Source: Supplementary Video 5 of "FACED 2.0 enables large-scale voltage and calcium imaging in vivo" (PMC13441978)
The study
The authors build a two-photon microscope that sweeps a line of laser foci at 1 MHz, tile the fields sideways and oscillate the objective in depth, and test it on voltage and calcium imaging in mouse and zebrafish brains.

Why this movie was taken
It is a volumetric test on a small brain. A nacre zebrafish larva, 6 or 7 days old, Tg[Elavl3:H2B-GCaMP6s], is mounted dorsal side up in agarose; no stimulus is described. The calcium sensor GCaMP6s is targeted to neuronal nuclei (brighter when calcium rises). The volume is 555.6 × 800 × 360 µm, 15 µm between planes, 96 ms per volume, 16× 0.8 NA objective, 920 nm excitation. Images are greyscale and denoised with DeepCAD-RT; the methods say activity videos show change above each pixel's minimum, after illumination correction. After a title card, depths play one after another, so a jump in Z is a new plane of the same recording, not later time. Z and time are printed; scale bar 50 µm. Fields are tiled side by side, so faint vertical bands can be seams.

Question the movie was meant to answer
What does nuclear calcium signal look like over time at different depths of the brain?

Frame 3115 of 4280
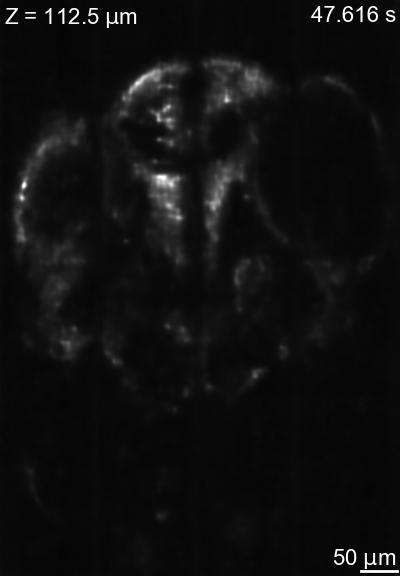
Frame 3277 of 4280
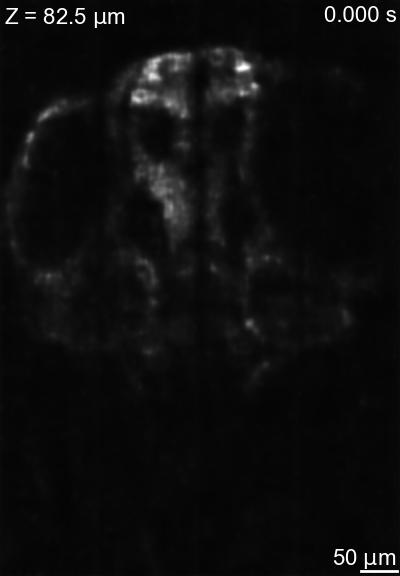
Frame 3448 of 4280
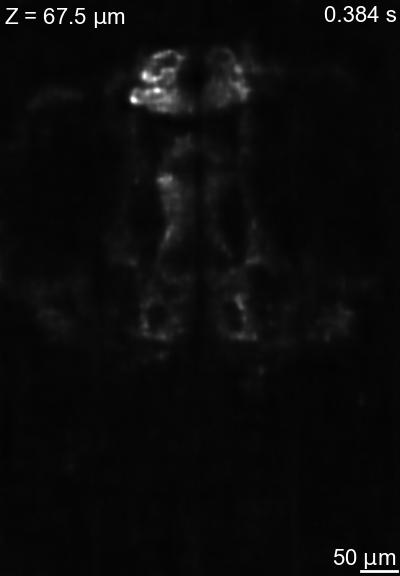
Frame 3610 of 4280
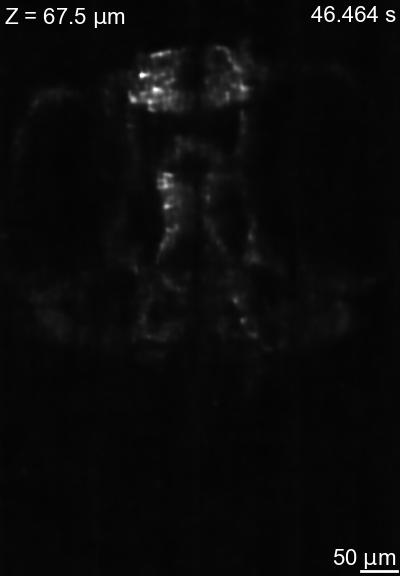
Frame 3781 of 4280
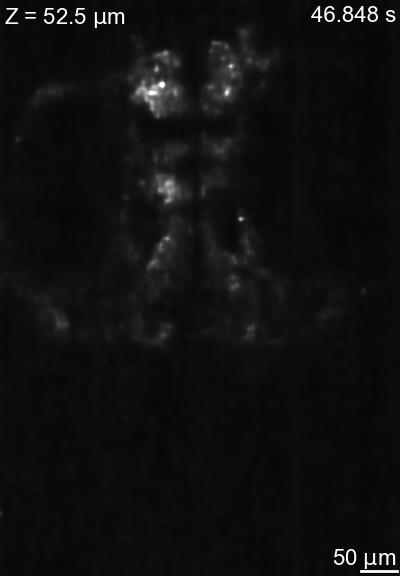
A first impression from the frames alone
Probable peripheral ganglia follow the hindbrain's two episodes. The cluster on the side of the shallower eye is bright at 4.6 s (frame 3298) and weaker at 41.5 s (3421). The notes give peaks near 5 and 37 s on both sides and low signal between. The position appears to be outside the brain, so a cranial sensory ganglion such as the trigeminal is a guess. If so, primary sensory neurons fire with the hindbrain, which suggests either feedback from the larva's own movement or a mechanical stimulus driving both. The oscillating objective and the agarose are possible mechanical sources.

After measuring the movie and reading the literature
Paired clusters beside the brain follow hindbrain episodes
In one embedded zebrafish larva, two small mirror-image cell clusters lying apparently outside the brain behind the eyes brighten in both of the two episodes (near 5 s and 37 s) that also pass through the hindbrain; what these cells are, and what makes them active, cannot be told from the movie.

What could not be tested comes first. There is no marker or atlas to name the cells, no record of movement, no paralysis, and only two episodes in one larva, the first already under way when recording begins. The cause therefore stays open.

The observation itself holds. About 205 µm from the midline on each side, a compact group of cells brightens near 5 s, falls silent for some twenty seconds, and brightens again near 37 s: two of two clusters in two of two episodes. On the right the most active pixels rise from 16 to about 60 grey levels each time; on the left the rise is smaller with the same timing. The late frame cited as weaker is the decay of the second event. Nine of nine hindbrain planes show the same two episodes.

In the two planes where both clusters are visible, 19 of 20 image patches that rise by more than a fifth in both episodes lie on them. They are not the only responders: one plane up only one of nine such patches does, neighbouring depths rise weakly, and much of the midbrain shares the time course. The episodes are brain-wide rather than a private link with the hindbrain. The image does not shift, background changes are tiny, and nothing saturates, so this is very probably calcium activity.

The cells lie ventrally, level with the lower half of the eye and apparently beyond the brain edge, in a line with a neuronal promoter. A cranial ganglion is the likeliest reading; trigeminal is one candidate among several.

The first reader offered movement feedback or an outside mechanical stimulus. A third option was missed: drive without movement. Trigeminal neurons of paralysed larvae already show strong spontaneous calcium events of unknown source, and dopaminergic fibres reach that ganglion. The clusters seem to rise slightly after the hindbrain mean, but by less than the sampling interval, and one of five measurements points the other way. Steady objective oscillation at ten cycles per second does not by itself give two isolated events.

The source paper plots the clusters, unlabelled, in Extended Data Fig. 10a, and traces in 10b show bumps at both times, without comment. The other larval movie is too noisy and lacks comparable episodes. Spontaneous activity in head ganglia is known; what I did not find in print is its coincidence on both sides with brain-wide episodes. That is a lead, resting on one animal. Raw 96 ms data, atlas registration and paralysis would decide it.

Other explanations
1. Movement feedback (40%). For: half-rise 33.6-33.8 s in ROI means against 32.8-33.4 s in hindbrain means. Against: the gap is below the 2.3 s sampling; cross-correlation is best at about 0 to +0.5 s for R82.5, R67.5, L82.5 and L67.5 and at -1 to -0.5 s for L52.5, so one of five points the other way; hindbrain pixels are spread over about 31-34 s; no movement seen or recorded.
2. Central, efferent or intrinsic drive without movement (40%), left out by the first reader. For: strong spontaneous trigeminal transients in bungarotoxin-paralysed larvae, source unknown (PMC10423815); dopaminergic fibres reach the trigeminal ganglion (PMC5868122). Against: neither ties ganglion activity to hindbrain episodes.
3. Outside mechanical event (20%). For: both sides together. Against: the objective oscillates steadily at about 10 Hz, which does not by itself give two isolated events; no image shift, but registered and denoised data cannot exclude a jolt.
4. Not a ganglion (40% before the question of cause): lateral brain tissue, other peripheral cells. For: no marker; weak co-variation at 97.5 µm. Against: discrete group beyond the visible brain edge.
5. Artefact such as motion or denoiser leakage (5%). Raw data not available to test the denoiser.

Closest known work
Nearest: PMC10423815 (opened): two-photon imaging of trigeminal and anterior lateral line afferents in 4 dpf larvae; strong spontaneous trigeminal transients in many recordings, in paralysed fish, source unknown. Same: spontaneous activity in head sensory ganglia. Differs: identified neurons, no simultaneous hindbrain. Left as new: bilateral co-activity with brain-wide episodes, in 1 larva and 2 episodes, with cell identity unproven.
PMC5868122 (opened): dopaminergic fibres to trigeminal and lateral line ganglia; anatomy.
PMC6947483 (opened): efference copy suppresses lateral line hair cells in fictive swimming; opposite sign for lateral line input.
PMC5499942 (opened): mechanosensory feedback boosts motor output in real movement; ganglion not imaged with the brain in the passages read.
PMC5529444 (opened): light-sheet profiling with ganglia among the registered regions; drug effects.
PMC4841782 (opened): spontaneous locomotor activity in paralysed larvae; no sensory ganglia in the passages read.
PMC10942351 (opened): no match for ganglia.
PMC5847330 (opened): movement feedback through trunk dorsal root ganglia; no such imaging in the passages read.

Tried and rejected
Onset-lag test: the apparent delay is below the sampling, and one of five ROIs points the other way, so it is not used as evidence. Movement: no shift found, but on registered data. Repeat in Video 4: uninformative. Correlation alone: rejected, since only two events exist and up to a fifth of patches exceed 0.75. A claim that the clusters are the only responders: rejected by the 97.5 µm plane (1 of 9 patches) and the midbrain map. Trigeminal identity by position: not settled. Literature searches without a direct match: checks.

